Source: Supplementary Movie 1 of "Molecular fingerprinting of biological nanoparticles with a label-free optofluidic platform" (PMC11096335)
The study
The authors combine label-free inline holographic microscopy with PDMS microfluidic chips to detect single nanoparticles, such as extracellular vesicles. They aim to coat the glass floor of each channel with a supported lipid bilayer, which later carries capture antibodies.

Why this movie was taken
To follow the on-chip coating procedure live. No cells are present. The solutions used are buffer, synthetic liposomes (POPC with 1% biotinylated lipid, extruded through 30 nm pores) and the AH peptide, a fusogenic agent; the label above the image names the current step. There is no dye: grey level is interference contrast between light scattered at the surface and light reflected from the glass/water interface (display range -0.04 to 0.03). Diffraction-limited spots can be particles, surface inhomogeneities or defects. Single panel, a zoom of 31.2 x 31.2 µm; recorded at 1 Hz; printed clock 00:00 to 01:44, read as min:s. Scale bar, if visible, 10 µm.

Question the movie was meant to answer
How do the number, contrast and distribution of spots on the glass change, if at all, during each labelled step, and how fast?

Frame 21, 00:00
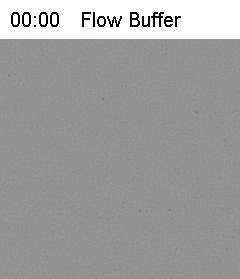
The system is a cell-free membrane being prepared for assembly: a glass channel floor, aqueous buffer, and, in later steps, POPC liposomes and the AH peptide. Phospholipid vesicles adsorb to glass, and neighbouring vesicles can rupture and fuse into one continuous sheet, a supported bilayer about 4-5 nm thick. Small POPC vesicles often rupture on glass unaided, but some can remain intact. In other work, AH, an amphipathic helix derived from the hepatitis C protein NS5A, inserts into adsorbed vesicles and destabilises them until they burst. The finished bilayer should resist nonspecific binding, while its biotinylated lipids provide anchors for capture antibodies.

The experiment asks how quickly vesicles attach and whether they become a uniform membrane. A compact vesicle scatters enough light to appear as a spot, whereas a smooth bilayer should add almost no local contrast, so bare glass and a perfect coating could look alike.

At 00:00 only buffer is flowing, and the surface is nearly featureless, with about four or five faint, scattered dark spots. Since no lipid has been introduced according to the label, these are probably glass irregularities or stray adsorbed particles; one frame cannot distinguish them. They set the background against which liposome arrival can be judged.

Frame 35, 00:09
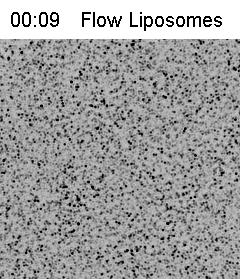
Liposomes have reached the glass and are sticking to it faster than any rupture removes them. The surface stayed essentially bare under buffer through 00:05. The first vesicles appear at 00:06, as the label changes to liposomes: about 200 scattered spots, most of them faint. By 00:07 there are well over a thousand, and by 00:09 they are so crowded that neighbours overlap and can no longer be counted individually.

Almost all of the dark spots seen at 00:07 keep their positions to 00:09 while new ones fill the gaps, so these are adsorbed vesicles held in place, not particles drifting past. Adsorption looks scattered over the whole floor rather than spreading from a front, as expected if vesicles arrive from solution and land independently. The range from faint to dark probably reflects vesicle size, since scattering rises steeply with size, plus some unresolved clusters.

Persistent spots argue for mostly intact vesicles, although any that ruptured early would be nearly invisible. The background between spots pales while the mean grey level of the field stays fixed, which is image normalisation and not evidence of a bilayer.

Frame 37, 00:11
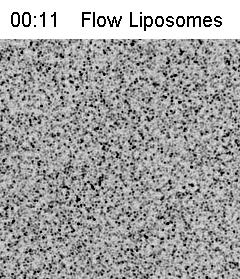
Liposomes are still accumulating on the glass faster than they are lost. Between 00:09 and 00:11 new spots fill most of the remaining gaps, and isolated vesicles increasingly become part of an overlapping, grainy carpet. Many of the darkest spots and clusters stay in place through the interval, so the added material builds on a pinned population. No clearing patch or spreading smooth front appears, so there is still no sign of collective rupture into bilayer.

Optical crowding does not mean the glass is covered. Vesicles extruded through 30 nm pores are probably well under 100 nm across, far smaller than their diffraction-limited spots, so even several thousand would occupy only a few percent of this area. In other work, some surfaces need a critical vesicle density before neighbours burst each other; probably much glass remains open here. Isolated ruptures could be hidden, because overlapping interference can also make individual spots strengthen or fade.

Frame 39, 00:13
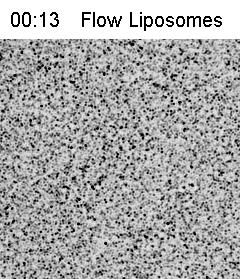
Liposome adsorption is levelling off: the number of dark vesicles stops climbing at about 00:12, after rising steeply until then. From 00:11 to 00:13 roughly one dark spot in seven is new, about half the share gained in the previous two seconds, and more than nine in ten of the earlier ones hold their positions. A few sites gain material and keep it, including a cluster in the upper left and a new isolated dark spot in the lower half, both present by 00:12, while some other dark spots weaken.

The gains fit continued adsorption. The losses could be single vesicles rupturing, flattening or detaching, but a new vesicle landing within the same diffraction-limited spot can also alter its neighbour's contrast, so these frames cannot separate the causes. No smooth patch opens around any fading spot, so rupture is not visibly spreading between neighbours.

The slower change does not prove the glass is saturated: the supply of liposomes may be falling, overlapping spots hide new arrivals, and spot number is becoming a poor measure of bound lipid.

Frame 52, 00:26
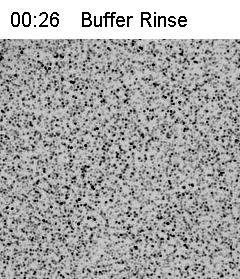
Vesicles are now leaving the visible population almost without replacement, so the layer thins without clearing. Arrivals have nearly ceased before the label changes: from 00:12 to 00:15, with liposomes still labelled as flowing, losses of dark vesicles already match or slightly exceed gains. The rinse label appears at 00:16, and from then on hardly any new spot can be found. By 00:26 about 15% of the dark vesicles seen at 00:15 are gone, gaps have widened and many spots are separate again, though well over a thousand remain and most dark ones have not moved.

The isolated vesicle noted in the lower half persists to 00:22 and is gone by 00:23 with no visible slide, and the upper-left cluster loses members. Scattered losses at fixed sites suggest individual rupture into nearly invisible bilayer patches. Detachment would look the same, but POPC vesicles usually bind glass tightly in other work, so rupture is probably the larger share. No clearing front spreads, and the survivors are probably intact vesicles awaiting AH.

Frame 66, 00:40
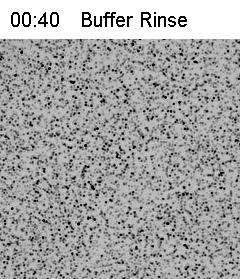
The vesicle layer is settling into a metastable state: losses continue early in this interval, then slow, leaving a thinner but still dense population. A close pair of dark vesicles right of centre persists to 00:28 and has largely gone by 00:31, and one member of a nearby dark duo also drops out while its partner remains. From about 00:35 to 00:40 the pattern barely changes. Many dark vesicles and compact clusters hold their places through the whole rinse.

With no fresh supply, the least stable vesicles probably ruptured or washed off first. Slowing loss fits either route, so it does not strengthen my earlier preference for rupture. The survivors are probably bound firmly enough to resist flow, yet not strained or crowded enough to burst alone. Losses remain scattered, with no spreading bilayer front. The slightly darker background probably reflects normalisation as dark spots disappear, so bilayer coverage cannot be read from it.

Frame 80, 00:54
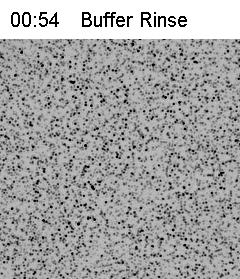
The adsorbed vesicle layer is holding as a metastable population under continued rinsing, with only slow, scattered losses and no collective conversion to bilayer. The arrangement of clusters and single vesicles at 00:54 is largely the one at 00:40. One conspicuous dark spot below and right of centre drops out between 00:40 and 00:42, while the vesicles around it stay. The upper-left cluster also loses contrast in that interval.

A loss completed within about two seconds, with no visible slide, fits a single vesicle bursting and flattening, or detaching between frames. If it ruptured, the exposed bilayer edge was not enough to trigger its neighbours. In other work such edges can spread rupture between crowded vesicles, so these survivors are probably too sparse or too weakly strained for that.

This slow attrition is the baseline for AH: rapid, widespread loss after it arrives would point to the peptide rather than to flow alone.

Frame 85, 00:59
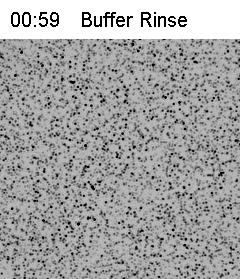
The adsorbed vesicles change very little over these five seconds, but a few are still being lost. Nearly all clusters and single vesicles keep their places and contrast from 00:54 to 00:59; of about 1,100 dark vesicles, roughly a dozen, or a little over 1%, fall to less than half their contrast, at scattered sites and without sliding. Almost nothing arrives, and no patch of glass clears.

The slow attrition seen earlier in the rinse has therefore slowed further without ending. The fragile or loosely held vesicles have probably mostly gone, leaving ones whose adhesion to the glass deforms them without exceeding what their membranes can withstand. Their fixed positions under flow suggest many contacts with the glass, since a weakly tethered vesicle would be expected to wobble or creep.

Buffer alone is evidently not finishing the coating at any useful rate: at roughly 0.3% of dark vesicles lost per second, most would still be there minutes later. This sets the background rate against which AH can be judged.

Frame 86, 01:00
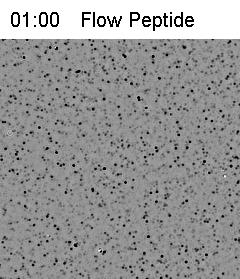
A different vesicle population is now in view, so this step cannot be read as AH bursting the layer within one second. At 01:00, as the label changes to peptide, well under half as many dark spots are visible as at 00:59, and wide gaps separate them.

If rupture alone had thinned the layer, the remaining vesicles should be a subset of those seen before, still in place. Instead, the dark sites of 00:59 match those of 01:00 no more often than chance, and no sideways shift of up to half the field, and no rotation or mirror image tried, brings the patterns together. A new background reference alone should leave surviving vesicles at matching places, so this is most likely a cut to another patch of glass or to a separately recorded run, with unrecorded time possible.

A few bright and ringed spots also appear, perhaps larger particles or places where the background differs. Early AH action before this frame remains possible. The peptide response therefore has to be measured from 01:00 onward within this new population. Many vesicle-like spots are present, with no spreading front.

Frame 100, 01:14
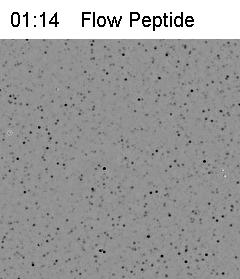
The vesicle layer is now breaking down under AH: just over half of the vesicles present at 01:00 are gone or below half contrast by 01:14, compared with about 1% lost in the last five seconds of rinsing elsewhere. Survivors keep their places, so this is real loss from one tracked population.

Loss speeds up through the interval: about 3% of the remaining vesicles per second at first, about 5-6% in the middle, and roughly 10% by the last two or three seconds, as if peptide must arrive and accumulate before membranes give way. It is scattered, only slightly heavier in the upper left, with no spreading front. Clusters shrink piecemeal: the elongated one in the upper left is reduced to a single vesicle before vanishing, and two tight pairs in the upper half each lose a member between 01:12 and 01:14. A neighbour's loss therefore does not immediately trigger the next vesicle.

AH is probably inserting into outer leaflets until each membrane gives way at its own time, spilling lipid into thin bilayer patches. Most distinct losses finish within a frame or two and leave almost no contrast, as complete flattening would, though detachment could look the same and patch merging cannot be seen.

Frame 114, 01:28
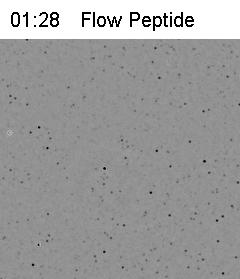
AH is driving the vesicle layer toward completion: the peptide has removed most of the vesicles visible at 01:14, and the process is now slowing as few susceptible ones remain. Of the vesicles seen at 01:00, roughly one in five still stands at 01:21 and little more than one in ten at 01:28. The remaining ones fail at close to 10% per second at first and about half to two-thirds of that by the end.

Neighbours still fail independently. One tight pair right of centre loses a member by 01:16 and another near the bottom by 01:23, yet both partners last to 01:28; across the field, close neighbours do not disappear together detectably more often than chance. Most conspicuous vesicles disappear without sliding, as expected if AH opens the membrane and it collapses into thin bilayer, though detachment remains possible.

In other work AH ruptures small, highly curved vesicles most readily, but here a vesicle's starting contrast hardly predicts how long it lasts, so optical size alone does not explain resistance. Most faint survivors have faded gradually to about half their contrast at 01:00, so they are probably shrinking vesicles or clusters that lost members; a few faint spots are unchanged and may be glass defects. The smooth background fits a bilayer but does not prove it is continuous.

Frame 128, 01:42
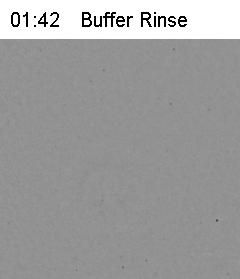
AH keeps opening the remaining vesicles one at a time until about 01:37; what follows is a single field-wide jump. The dark vesicle right of centre is gone by 01:30, along with one member of the lower-right pair; others drop out by 01:35. A ringed bright site at the left turns dark by 01:35, perhaps a large particle or aggregate changing or settling.

At 01:38, still labelled peptide, nearly every remaining spot dims to about half its contrast together, whatever its size or position, and at 01:39, as the buffer label appears, well over a hundred are gone. Individual ruptures do not keep time like that. The half-contrast frame looks like an average of before and after, across unrecorded time, a new background reference or a sudden flush. Fifteen or so spots, including the other member of that pair, keep much of their contrast at unchanged positions, so the field did not shift.

If the loss is real, most 01:28 survivors were removable lipid; under a new reference, static vesicles could simply have become invisible. From 01:40 to 01:42 the surface is nearly stable, but one conspicuous vesicle in the lower left, unaffected by the jump, fades out between 01:39 and 01:41. A finished bilayer is therefore not shown; continuity and AH removal remain untested.

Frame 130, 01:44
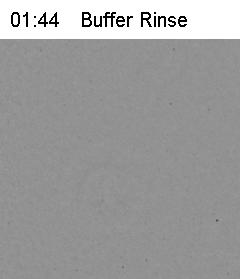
The coated surface is now nearly static, with a single faint residual particle clearly lost and no visible relapse into a vesicle-covered state. One faint spot in the upper part of the field, left of centre, disappears between 01:42 and 01:43 and stays gone, without a visible slide. The darkest remaining spot, at the lower right, keeps its place but continues to lose a little contrast, and most of the other dozen or so hold theirs.

The lost particle may be a late vesicle opened by AH still bound to its membrane, or something loosely held that the rinse carried off. One event cannot separate these. The slow fading of the darkest spot fits a vesicle or aggregate still giving up material; the steady ones could be resistant vesicles, trapped lipid aggregates or glass defects.

The surface is nearly, but not quite, as clean as the bare glass at 00:00, with a few dozen barely detectable sites against about six. That is as expected if most lipid has flattened into a smooth bilayer with some residue, but a changed background reference could also hide static vesicles. Contrast alone cannot exclude gaps or lipid washed away; lipid mobility or antibody-capture tests would be needed to show a continuous, functional coating.

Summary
POPC liposomes adsorb to glass as compact, strongly scattering vesicles, and AH peptide then destabilises them, probably flattening them into a supported bilayer too thin and smooth to see. The glass was nearly featureless until 00:05. The first vesicles landed at 00:06, well over a thousand spots were present by 00:07, and the layer was crowded beyond counting by 00:09. Dark spots stopped increasing at about 00:12, and by 00:15, just before the rinse label at 00:16, losses matched or exceeded arrivals. The layer then thinned ever more slowly, with a little over 1% of dark vesicles lost from 00:54 to 00:59. At 01:00 an unrelated pattern of spots replaced it, most likely a cut to another patch or run. Under AH, just over half of these vesicles disappeared by 01:14 and nearly nine in ten by 01:28. At 01:38 almost all remaining spots halved in contrast together, and by 01:39 only a dozen or so remained readily visible; the surface was nearly static to 01:44.

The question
The movie answers this partly. Liposomes raised spot number from about five to a crowded, field-wide layer in about 4 s (00:05, 00:07, 00:09), with a broad range of dark contrasts. The rinse thinned this scattered layer over tens of seconds, slowing to about 0.3% per second (00:16 to 00:59). AH caused scattered loss that sped up from about 3% to 10% of remaining vesicles per second, then slowed (01:00, 01:14, 01:28), only slightly earlier in the upper left. The jumps at 01:00 and 01:38–01:39 cannot give rates, and a new reference at the second could hide static vesicles. In the companion movie of unaided liposome fusion, a clearing front sweeps the field; no such front appears here. Rupture, detachment and bilayer continuity cannot be told apart by spot loss.

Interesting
First, loss during the rinse slows almost to nothing while the layer is still dense. This could reflect a fragile subpopulation lost first, leaving vesicles whose adhesion does not strain them to rupture. I am fairly sure of the slowing, less of its cause. Dual labelling of membrane and contents, across vesicle sizes, would separate rupture from detachment.

Second, under AH, neighbours do not detectably fail together, and starting contrast hardly predicts lifetime. Peptide action may be local to each vesicle, without edge-triggered spreading, and not governed by size alone. I am moderately sure, since spots can hide several vesicles. Faster imaging at varied vesicle density and AH dose could test for neighbour-dependent rupture times.

Third, the darkest spot at 01:44, and one near the lower edge, sit where dark spots stood at 01:14, and the darkest is still fading slowly. They may be AH-resistant multilamellar vesicles or aggregates; static defects would suit the few unchanging faint spots better. I am fairly sure of the positions, unsure of identity. Membrane dye, detergent and cryo-EM of the liposome stock would help.

